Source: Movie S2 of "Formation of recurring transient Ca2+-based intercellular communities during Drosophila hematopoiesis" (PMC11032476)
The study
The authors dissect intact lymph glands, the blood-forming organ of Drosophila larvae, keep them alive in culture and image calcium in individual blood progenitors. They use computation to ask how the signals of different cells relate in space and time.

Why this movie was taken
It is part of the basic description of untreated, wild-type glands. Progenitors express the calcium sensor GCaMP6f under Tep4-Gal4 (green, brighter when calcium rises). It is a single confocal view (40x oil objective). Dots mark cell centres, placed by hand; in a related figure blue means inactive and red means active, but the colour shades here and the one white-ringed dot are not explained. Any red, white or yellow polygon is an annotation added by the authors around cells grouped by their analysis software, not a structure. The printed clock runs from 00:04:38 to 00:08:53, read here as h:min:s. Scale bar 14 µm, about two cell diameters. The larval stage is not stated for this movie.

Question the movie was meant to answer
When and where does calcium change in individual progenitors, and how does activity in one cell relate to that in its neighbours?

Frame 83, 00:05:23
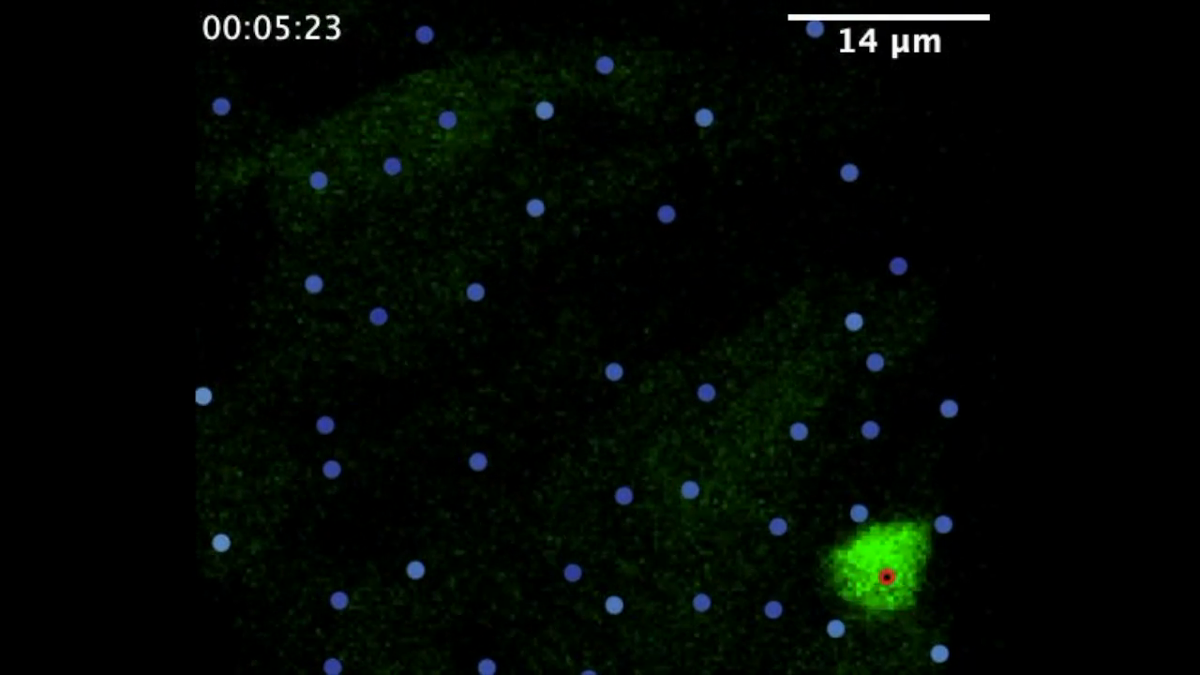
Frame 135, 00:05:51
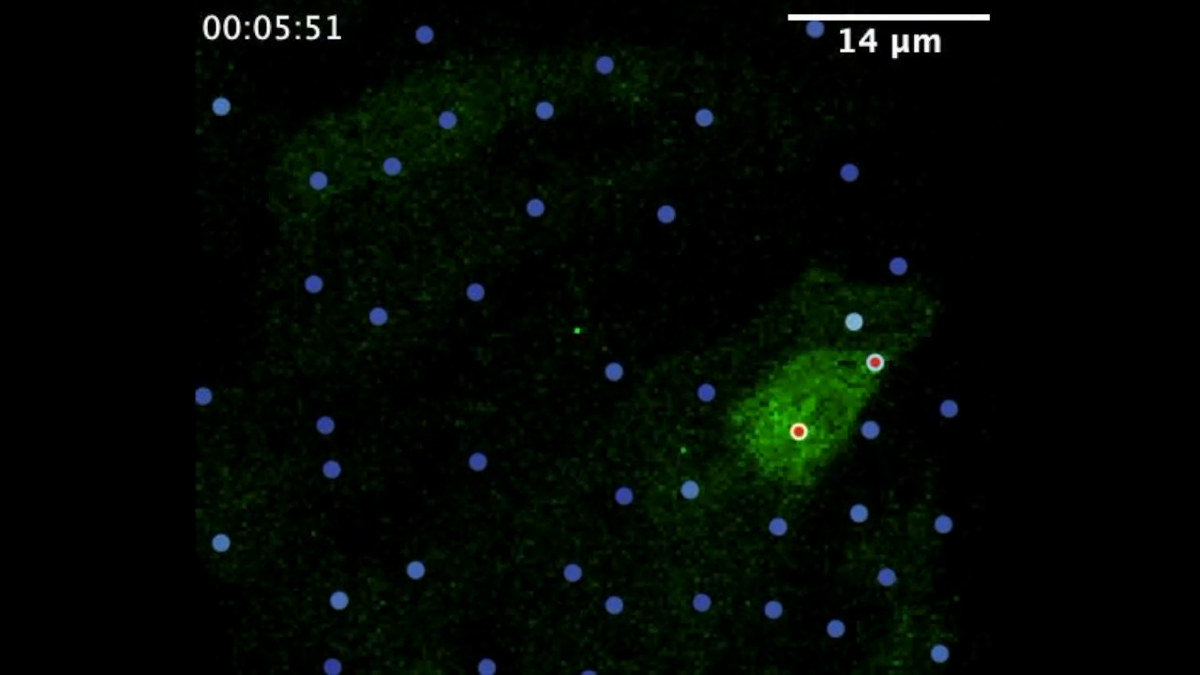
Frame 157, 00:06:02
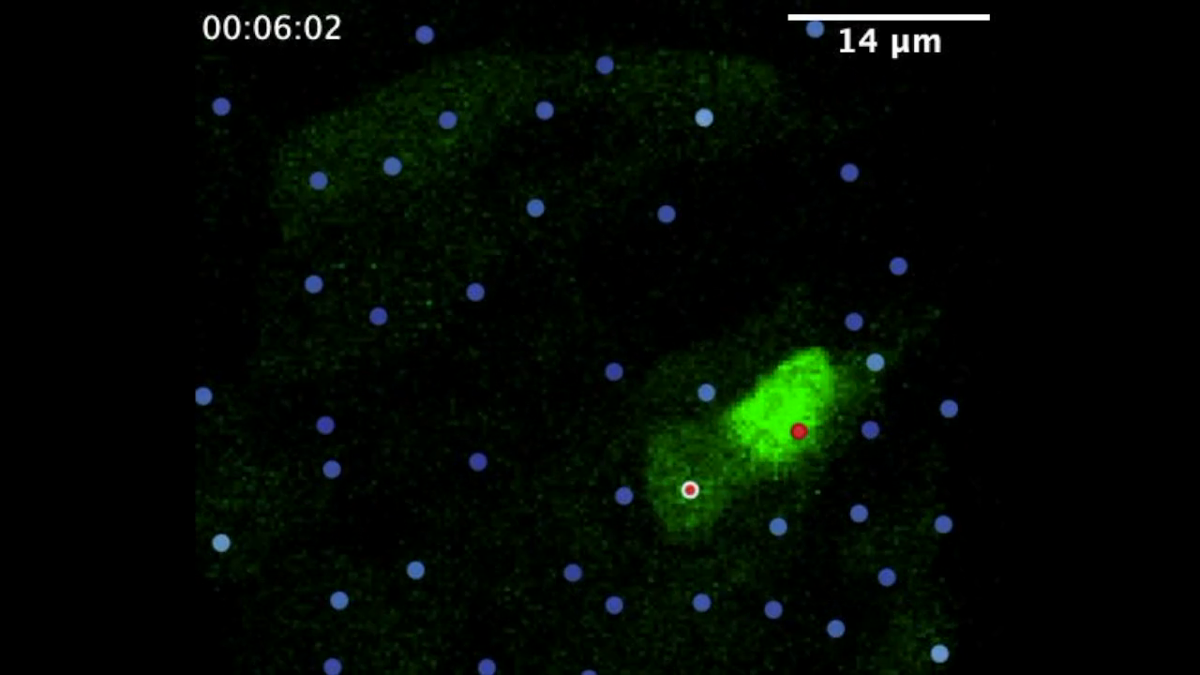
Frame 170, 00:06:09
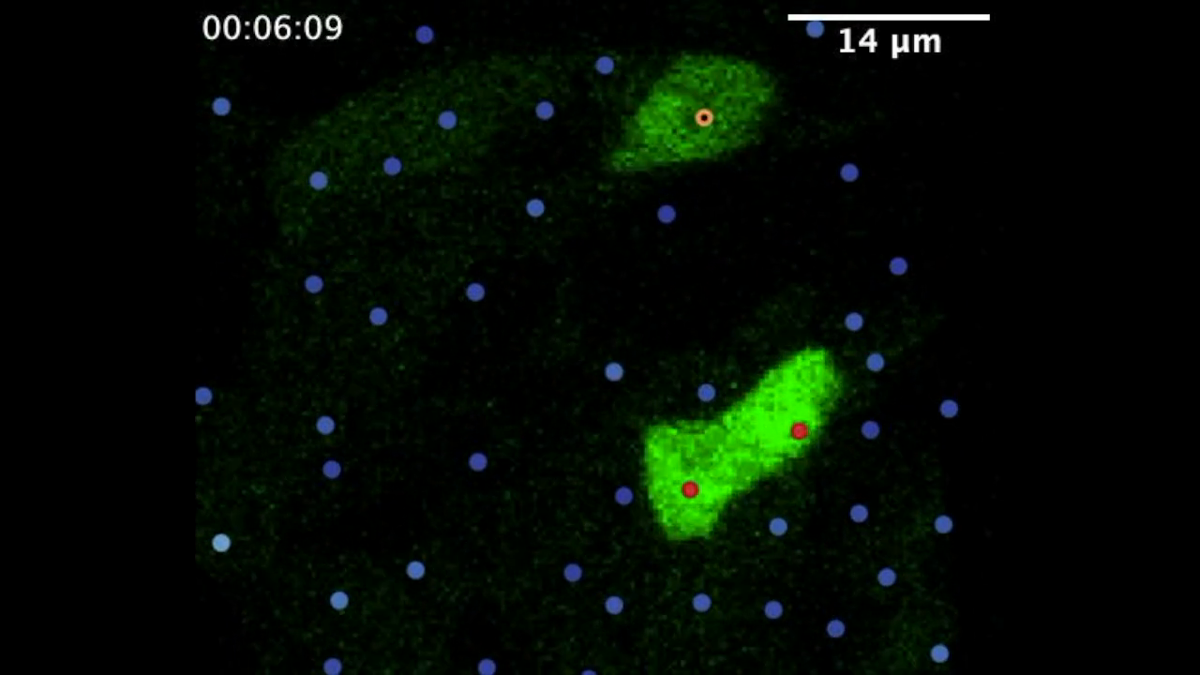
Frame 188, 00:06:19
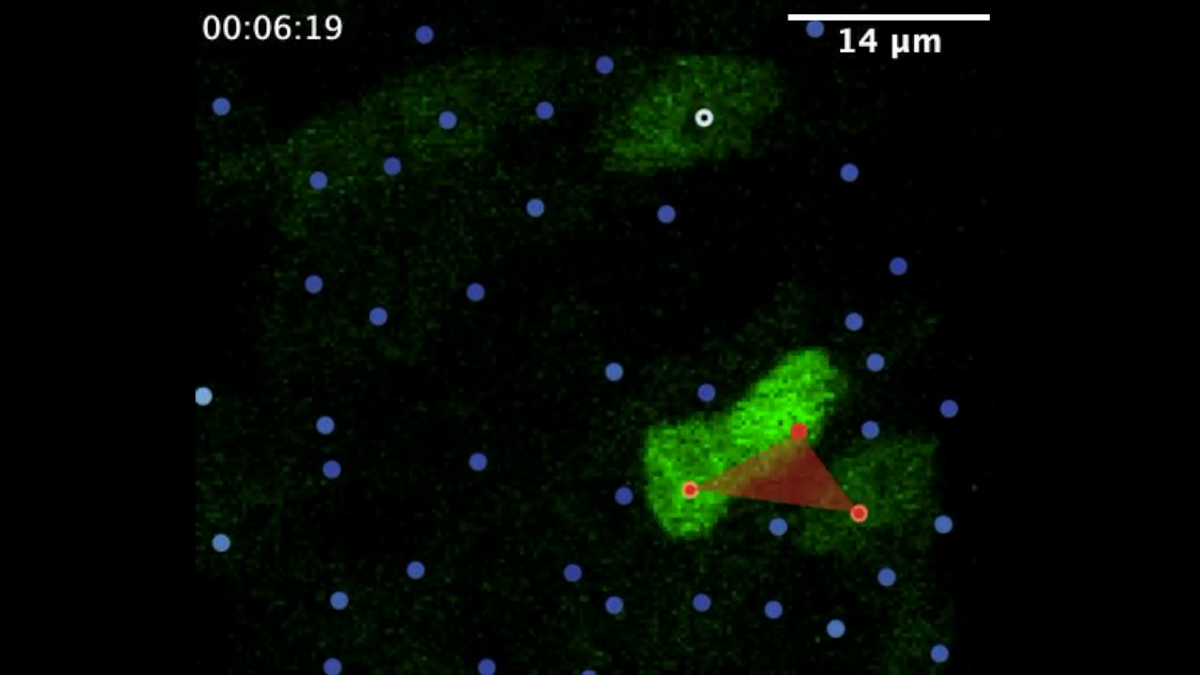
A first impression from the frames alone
Same touching pair fires separately twice, then alternates back and forth. Seen: the round cell spikes at 00:05:23 while the slender cell stays dark. The slender cell spikes at about 00:06:52-00:06:56 while the round cell stays dark. From 00:08:06 the order is round, slender (00:08:09), round (00:08:16), slender (00:08:20). Inference: the contact did not change visibly, so effective coupling may depend on cell state (store filling, IP3 level, gap-junction gating) rather than wiring alone. The alternation could be a two-cell reverberation, each cell re-triggering the other once it recovers. Two intrinsic oscillators or a shared drive could look the same.

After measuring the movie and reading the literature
Touching blood progenitors fire alone, then take turns
In one pair of touching blood-progenitor cells in a fly larva, each cell first fired a calcium pulse that left the other silent, and minutes later they fired in turn in a single bout whose cause could not be settled.

Blood progenitors of the fly lymph gland share calcium signals with neighbours through gap junctions. Does one touching pair ignore each other at one time and take turns at another?

What could not be tested comes first. Whether one cell triggers the other needs ablation or gap-junction block, which no available movie offers. The proxy test went against it: in Movie S1, 11 of 16 quick refires had no neighbour spike in between, and neighbour-linked refires were no commoner than with time-shifted traces (5 versus 4.1, p 0.40).

The sequence itself is real, in 1 pair, with 1 alternating bout among 3 active episodes. At frame 83 the round cell rose from 18 to 138 grey levels while the slender one stayed at 4-5; at frame 249 the slender cell reached about 139 while round stayed near 15. Light from one cell therefore does not leak into the other. Later round ramped to 81, slender jumped to 142 as round fell to 42, and round jumped again to 124 about 7 s after slender's peak. Slender then rose again, 37 to 64, in all 19 blocks tested. Solo and bout shapes match for the main events (r 0.85-0.94).

The fourth step is not private to the pair. A third cell rose in the same scan, the change map matches slender's solo shape poorly (r 0.38), and another nearby cell rose with round's opening ramp. Round also showed a small rebound while slender was silent.

Related sequences appear in both other movies. One S1 pair fired lower-upper-lower, lower-upper, lower alone, and upper-lower with a second rise mainly in lower. One S3 cell refired after neighbours. Label shuffling in S1 gives more A-B-A than chance in 5 of 6 settings, but A-B-A-B in none, and local clustering or shared light could produce the former.

Re-excitation within a small coupled group leads at about 40%, intrinsic bursts follow at 30% and a shared drive at 22%. Any role of stores, IP3 or junction gating is inference.

The source paper partly has this. Figure 2F pictures a touching pair firing lower-upper-lower-upper, used there to illustrate interactions inside and outside a hotspot. Recurrent, direction-free, gap-junction-dependent communities are reported. Threshold gap-junction models already allow state-dependent transmission (PMC2928752). What remains new is small: one pair described as separate at two times and alternating at a third. It is a new case of a known kind.

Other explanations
1. Intrinsic doublets or bursts, with neighbours coinciding locally (about 30%). For: 11 of 16 quick refires in S1 have no neighbour spike between; round has a 12-level rebound with slender silent. Against: A-B-A exceeds label shuffle in S1; slender had no rebound in its one solo decay.
2. Shared drive or group event, including cells above or below the plane (about 22%). For: a nearby cell rose with round's ramp, slender's last rise coincides with a third cell, then a fourth cell rises (16 to 48, frames 423 to 427). Against: round and slender move in opposite directions at frames 388-397, which one common pulse would give only with cell-specific delays.
3. Artefact: bleed-through, display gain, focus, repeats (under 5%). Against: solo events show no cross-bleed, background stays about 5-6 through the turns, repeats removed.
4. Different stacked cells in each bout (about 4%). For: the outlines overlap by about 1,500 px and the optical stack was not supplied. Against: map correlations 0.85-0.94 for the main events.

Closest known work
Nearest: PMC11032476, the source paper (opened). Same tissue; Fig 2F already pictures a taking-turns pair. Left as new: only the description that one pair has two solo episodes and one alternating bout, with the unresolved refire statistics.
PMC5317010 (opened, passages): Drosophila wing disc local spikes, waves and oscillations with gap-junction coupling and store refilling; tissue scale, not a pair taking turns.
PMC2928752 (opened, passages): astrocyte chain model in which IP3 passes gap junctions only above a threshold, so transmission depends on state; a model, not this tissue.
PMC5226819 (opened, passages): model of phase waves in gap-junction-coupled cells led by the most sensitive; not alternation.
PMC10140546 (opened, passages): calcium neighbourhoods in mouse epidermal stem cells; the passages seen do not treat alternation.
PMC8601605 (abstract only): wing disc model of spikes, transients and waves; not an alternating pair.
Ho et al. 2021 (reference 9, same tissue) was not found in the searches and was not read; it could contain similar pairs.

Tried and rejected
Bleed-through, saturation, repeated frames and gain change rejected. Different cells per bout unlikely. A first factorisation and a first S1 run failed and were rerun (then 22, 23). The first S1 refire test was null; it used all 24 regions, some of them sharing signal, at 6.36 s. A label-shuffle test was then tried with regions that duplicated others removed: A-B-A p below 0.05 in 5 of 6 settings, A-B-A-B in 0 of 6. Its positive control, neighbour lag, was above shuffle within 14 µm (p 0.004-0.01) but borderline in touching pairs (p 0.031-0.072), so power for touching pairs is low. One gland, several settings, no correction: p values are descriptive.

